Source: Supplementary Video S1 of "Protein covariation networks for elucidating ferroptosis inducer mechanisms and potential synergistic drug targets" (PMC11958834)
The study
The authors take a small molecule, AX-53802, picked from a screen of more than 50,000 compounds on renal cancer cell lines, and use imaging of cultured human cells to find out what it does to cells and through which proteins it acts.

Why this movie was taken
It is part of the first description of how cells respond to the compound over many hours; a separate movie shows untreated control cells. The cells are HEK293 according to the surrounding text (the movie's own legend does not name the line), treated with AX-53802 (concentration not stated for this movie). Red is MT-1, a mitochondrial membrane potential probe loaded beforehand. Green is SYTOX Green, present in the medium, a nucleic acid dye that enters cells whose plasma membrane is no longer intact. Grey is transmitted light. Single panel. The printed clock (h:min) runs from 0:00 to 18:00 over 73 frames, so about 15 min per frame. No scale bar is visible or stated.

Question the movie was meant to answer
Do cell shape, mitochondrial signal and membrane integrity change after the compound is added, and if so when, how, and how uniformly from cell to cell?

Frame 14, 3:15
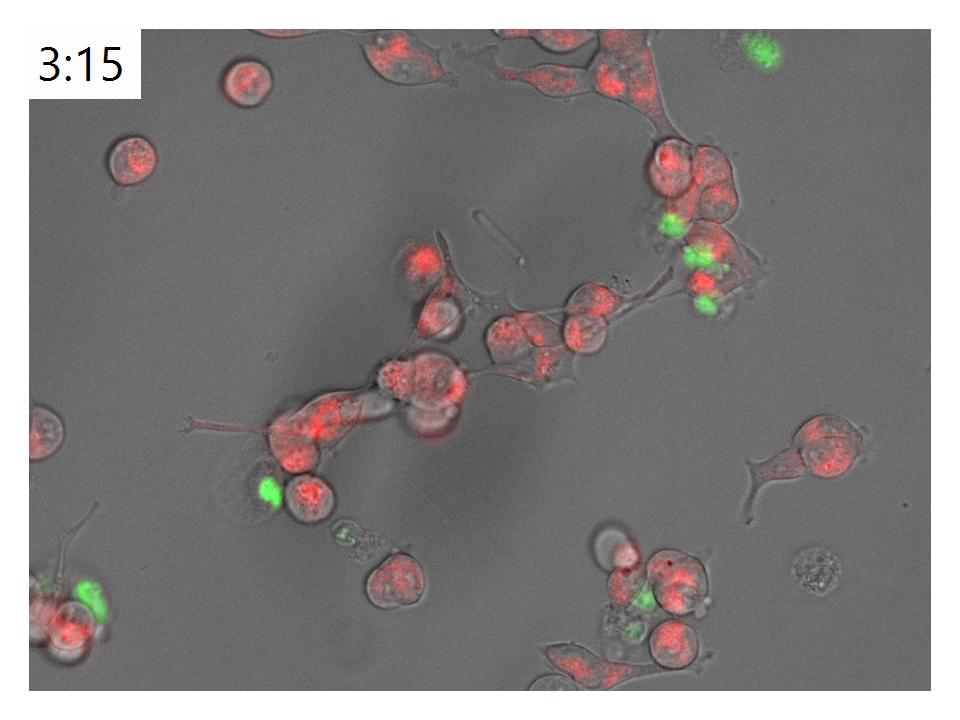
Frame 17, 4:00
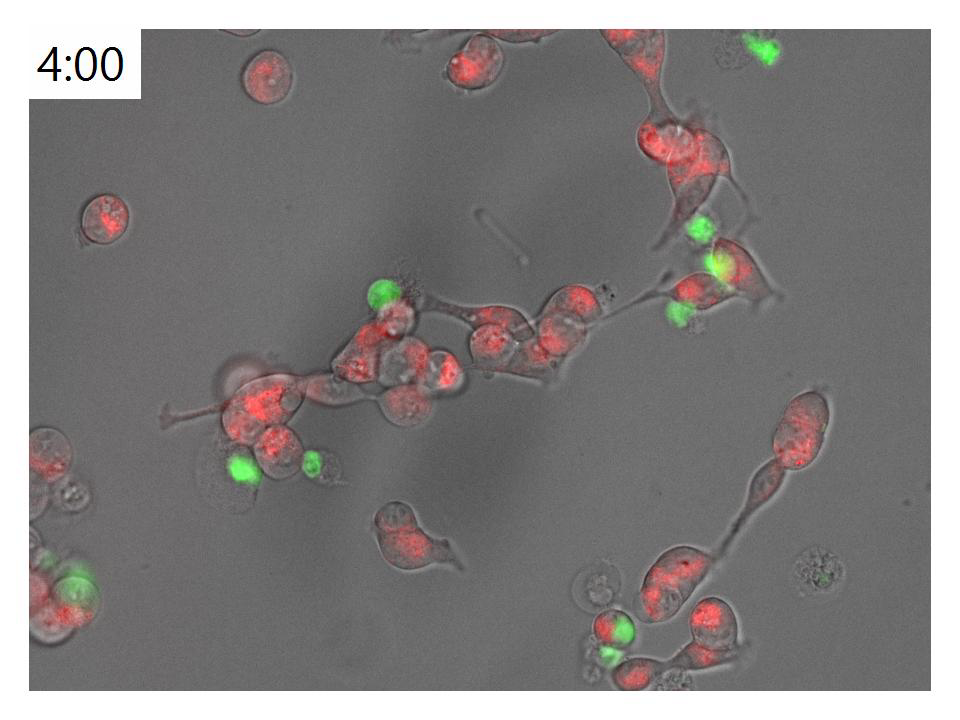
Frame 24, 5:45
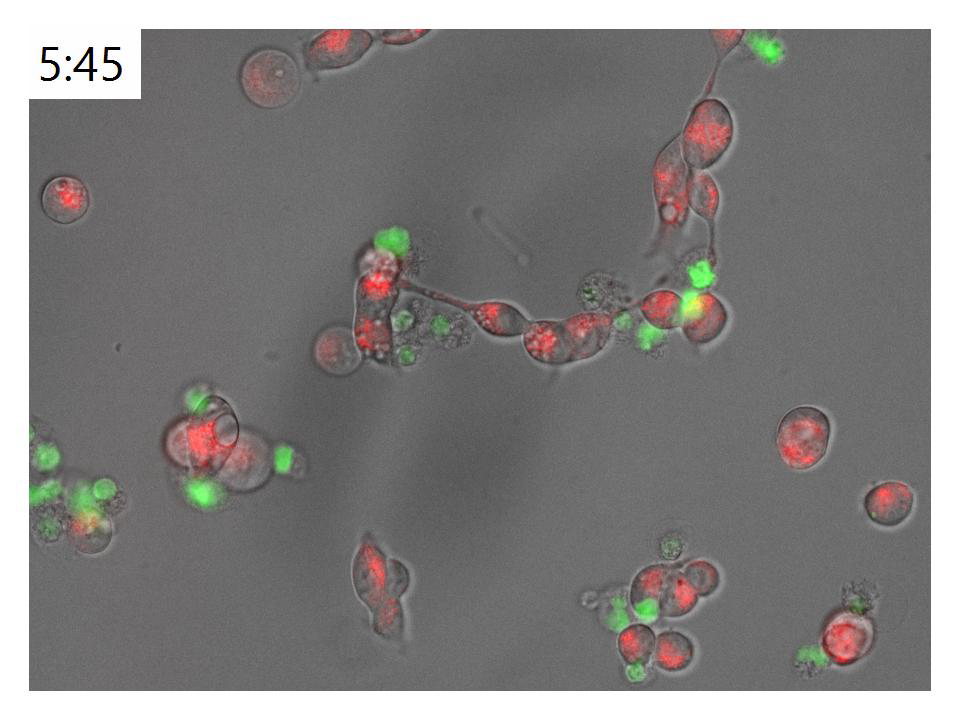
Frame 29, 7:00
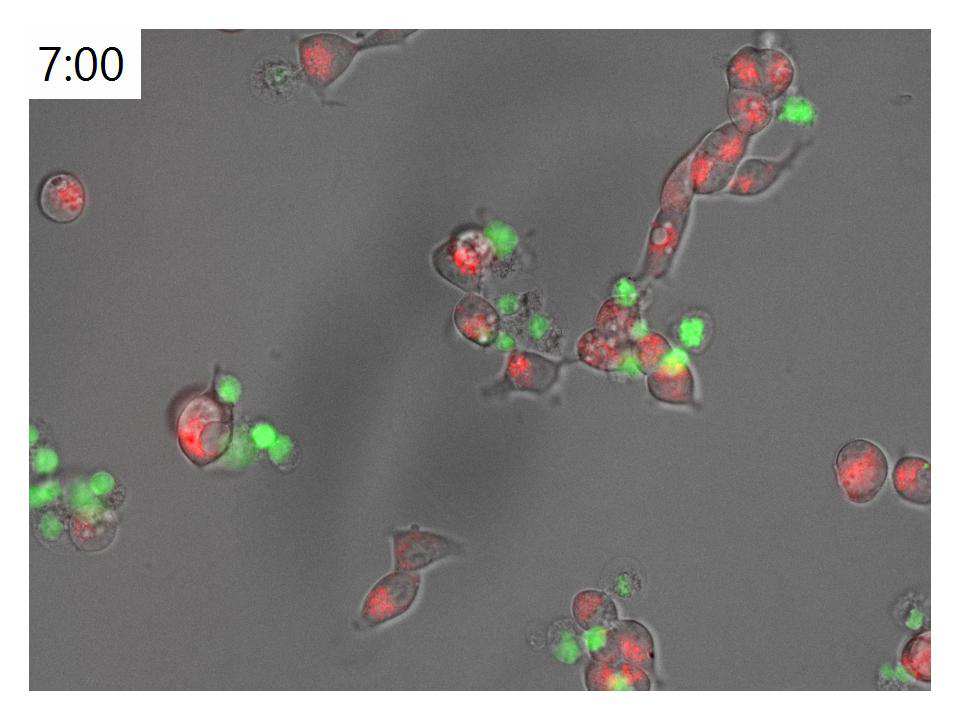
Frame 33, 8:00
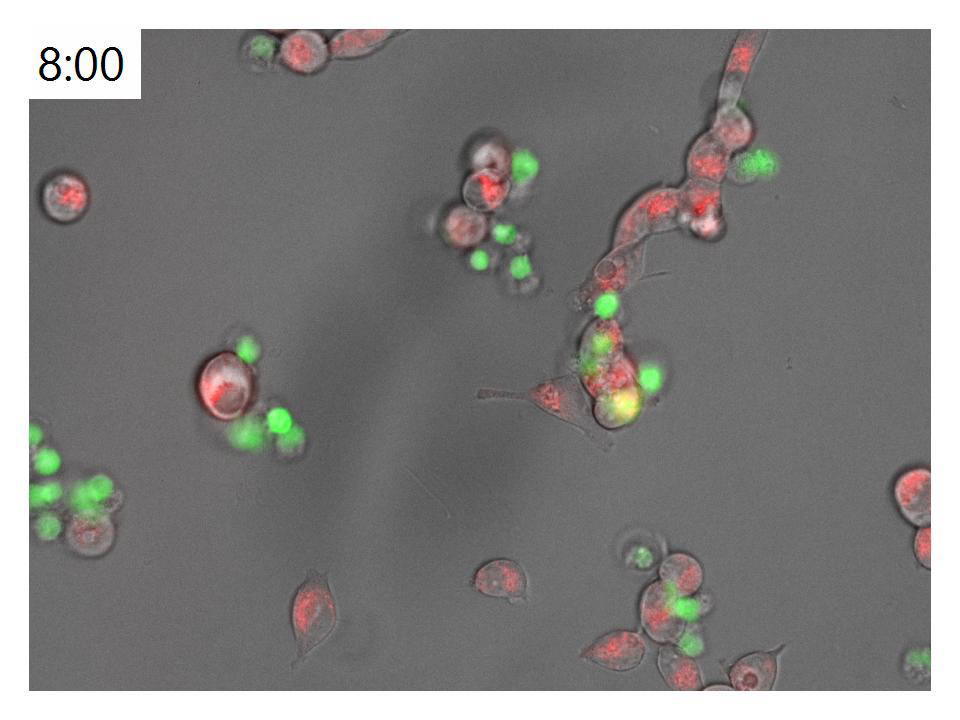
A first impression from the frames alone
One cell keeps a giant clear compartment for nearly 15 h while holding MT-1. Seen: a sharply bounded compartment appears at about 3:15, grows, pushes MT-1-labelled mitochondria into a crescent and persists to 18:00. The cell meanwhile crawls, extends a branched process and rounds again. From about 12:30 the contents look granular. Inference: this could be a macropinosome- or endosome-derived vacuole, or an engulfed cell in an entotic vacuole. The long viability makes it unlike the surface balloons that end in rupture. Identity is unresolved, and this is one cell.

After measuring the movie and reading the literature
Drug-treated cell lives with a giant clear vacuole
In one recorded field of cultured human cells given a ferroptosis-inducing drug, one cell grew a large clear compartment and kept its mitochondrial signal and a sealed membrane to the end of the 18 h movie, and two other living cells held clear vacuoles late on; what makes the vacuoles is untested.

The tests that would identify this structure, a fluid tracer, membrane markers, z-stacks, Fer1 rescue and a detached-cell control, are absent. What follows is one cell followed in one field, with two further vacuolated cells seen late; origin, cause and any role in survival are untested.

The compartment is real. It shows as a faint ring near a cell-cell junction at 3:15 and is unambiguous by 4:00-4:15. Traced outlines that fit give about 21 px at 4:15, 26 at 6:00, 34 at 7:45, 40 at 9:15 and 44-46 from 11:45 to 14:45. From 4:15 to 6:15 it holds almost no MT-1 and no SYTOX, and mitochondria form a crescent around it. The brightest MT-1 is similar at 3:00 and 18:00, and the cell stays SYTOX-negative.

Some measurements cut the other way. Interior red is raised after 6:45, so the compartment is shown to be clear only early. Bulk MT-1 dips between about 10:45 and 15:45. Texture does not change at 12:30.

Two parts of the description need correcting. Other living cells are vacuolated at 17:00-18:00, one packed with small vacuoles and one mostly filled by one, giving about 3 of roughly 8 MT-1-positive bodies, a count limited by the unresolved cluster. And the late object is probably two cells: a living neighbour stops being resolved at about 6:15 and a separate MT-1 mass appears at several late frames, though most frames show a single mass.

An engulfed cell fits poorly at the start, since the compartment begins far smaller than a cell and empty of MT-1. A nucleus or a surface balloon fits worse. The best reading is a cytoplasmic vacuole; an endocytic origin is inference. The control field showed nothing comparable in the frames viewed, but its cells are mostly spread, so drug and detachment are confounded. The other drug movies opened end before onset.

The source paper does not mention vacuoles in the passages read or searched; Fig. 1 and Fig. S3 do not resolve them. It does report slowed transferrin recycling. The nearest paper opened describes a giant vacuole in detached, actin-disrupted cells (PMC11542918), there limited to secretory-tissue lines. Evidence against a protective role is that a cell without an obvious vacuole also survives and actin disruptors do not change RSL3 sensitivity.

This is a thinly sampled instance of a known kind of vacuolation. Counting vacuolated survivors with and without Fer1, with dextran, would decide whether it matters.

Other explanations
1. Entosis / engulfed cell, about 10%. For: close contact with a second MT-1 cell, nested outlines, specks from about 10:45. Against: starts far smaller than a cell and grows; no MT-1 at 4:15-6:15; no SYTOX-positive nucleus; second MT-1 mass lies outside. A late inner corpse shielded from SYTOX is not excluded; needs z-stacks.
2. Overlap of cells or a trapped intercellular pocket / invaginated bleb, about 8% as whole explanation. For: first seen beside a junction; two cells probably overlap later; interior red rises after 6:45. Against: at f18-f28 a smooth closed rim lies inside one outline and moves with it. It may explain part of the nested look from f41.
3. Nucleus outlined by perinuclear mitochondria, about 2%. Against: not visible before, grows from small, pushed to the cell edge. No nuclear dye.
4. Surface balloon, about 2%. Against: enclosed, no rupture for over 14 h, unlike the balloons that turn SYTOX-positive (f9-14) or rupture (f61-66).
Within the vacuole reading: endolysosomal swelling of PIKfyve type about 15%, other or unspecified vacuole about 18%; not separable without markers. Ordinary vacuolation of a stressed, poorly attached cell, unrelated to ferroptosis, fits every measurement equally well.

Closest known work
NEAREST OPENED: PMC11542918 (passages), giant unilocular vacuole (GUVac) in detached, actin-disrupted mammary cells. Same: nascent vacuoles at about 2 h that enlarge and merge into one occupying most of the cell, no inner cell, cells survive. Differs: latrunculin/cytochalasin in suspension, secretory-tissue lines only, matrix attachment suppresses it; here cells (HEK293 per the text) with a GPX4-targeting ferroptosis inducer, and the cell still extends processes. Left as new: only that a look-alike occurs in this setting (1 cell followed, 2 more seen late).
PMC11625328 (opened, passages): actin disassembles in ferroptosis; latrunculin and cytochalasin did not change sensitivity to RSL3, which speaks against an actin-loss vacuole that protects. 'Vacuol' returned no passage.
PMC8261248 (opened by word search): lists ferroptosis with necrotic swelling; no giant vacuole in survivors in the passages returned.
Not opened, search openings only: PMC3118192, PMC9267113 (methuosis); PMC11171791, PMC10803372, PMC6150535 (PIKfyve vacuolation); PMC11059358, PMC10907354 (entosis).
Searches for vacuoles with GPX4 inhibitors gave no matching report among the hits; the search covers titles and abstracts only.

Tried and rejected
Automatic edge tracing failed at f14-16, 21-22, 52, 55 and 73; those diameters are discarded. Interior texture gave no change at 12:30, so a granular transition at that time is not supported. MT-1 intensity cannot show constant membrane potential (focus, display compression, preloaded dye; p95 falls mid-movie). Separate-mass detection for two cells was positive in only some late frames. A rate of vacuolated survivors was not measured because the cluster is unresolved and cells leave the field. The control was inspected by eye in selected frames, with no validated detector.

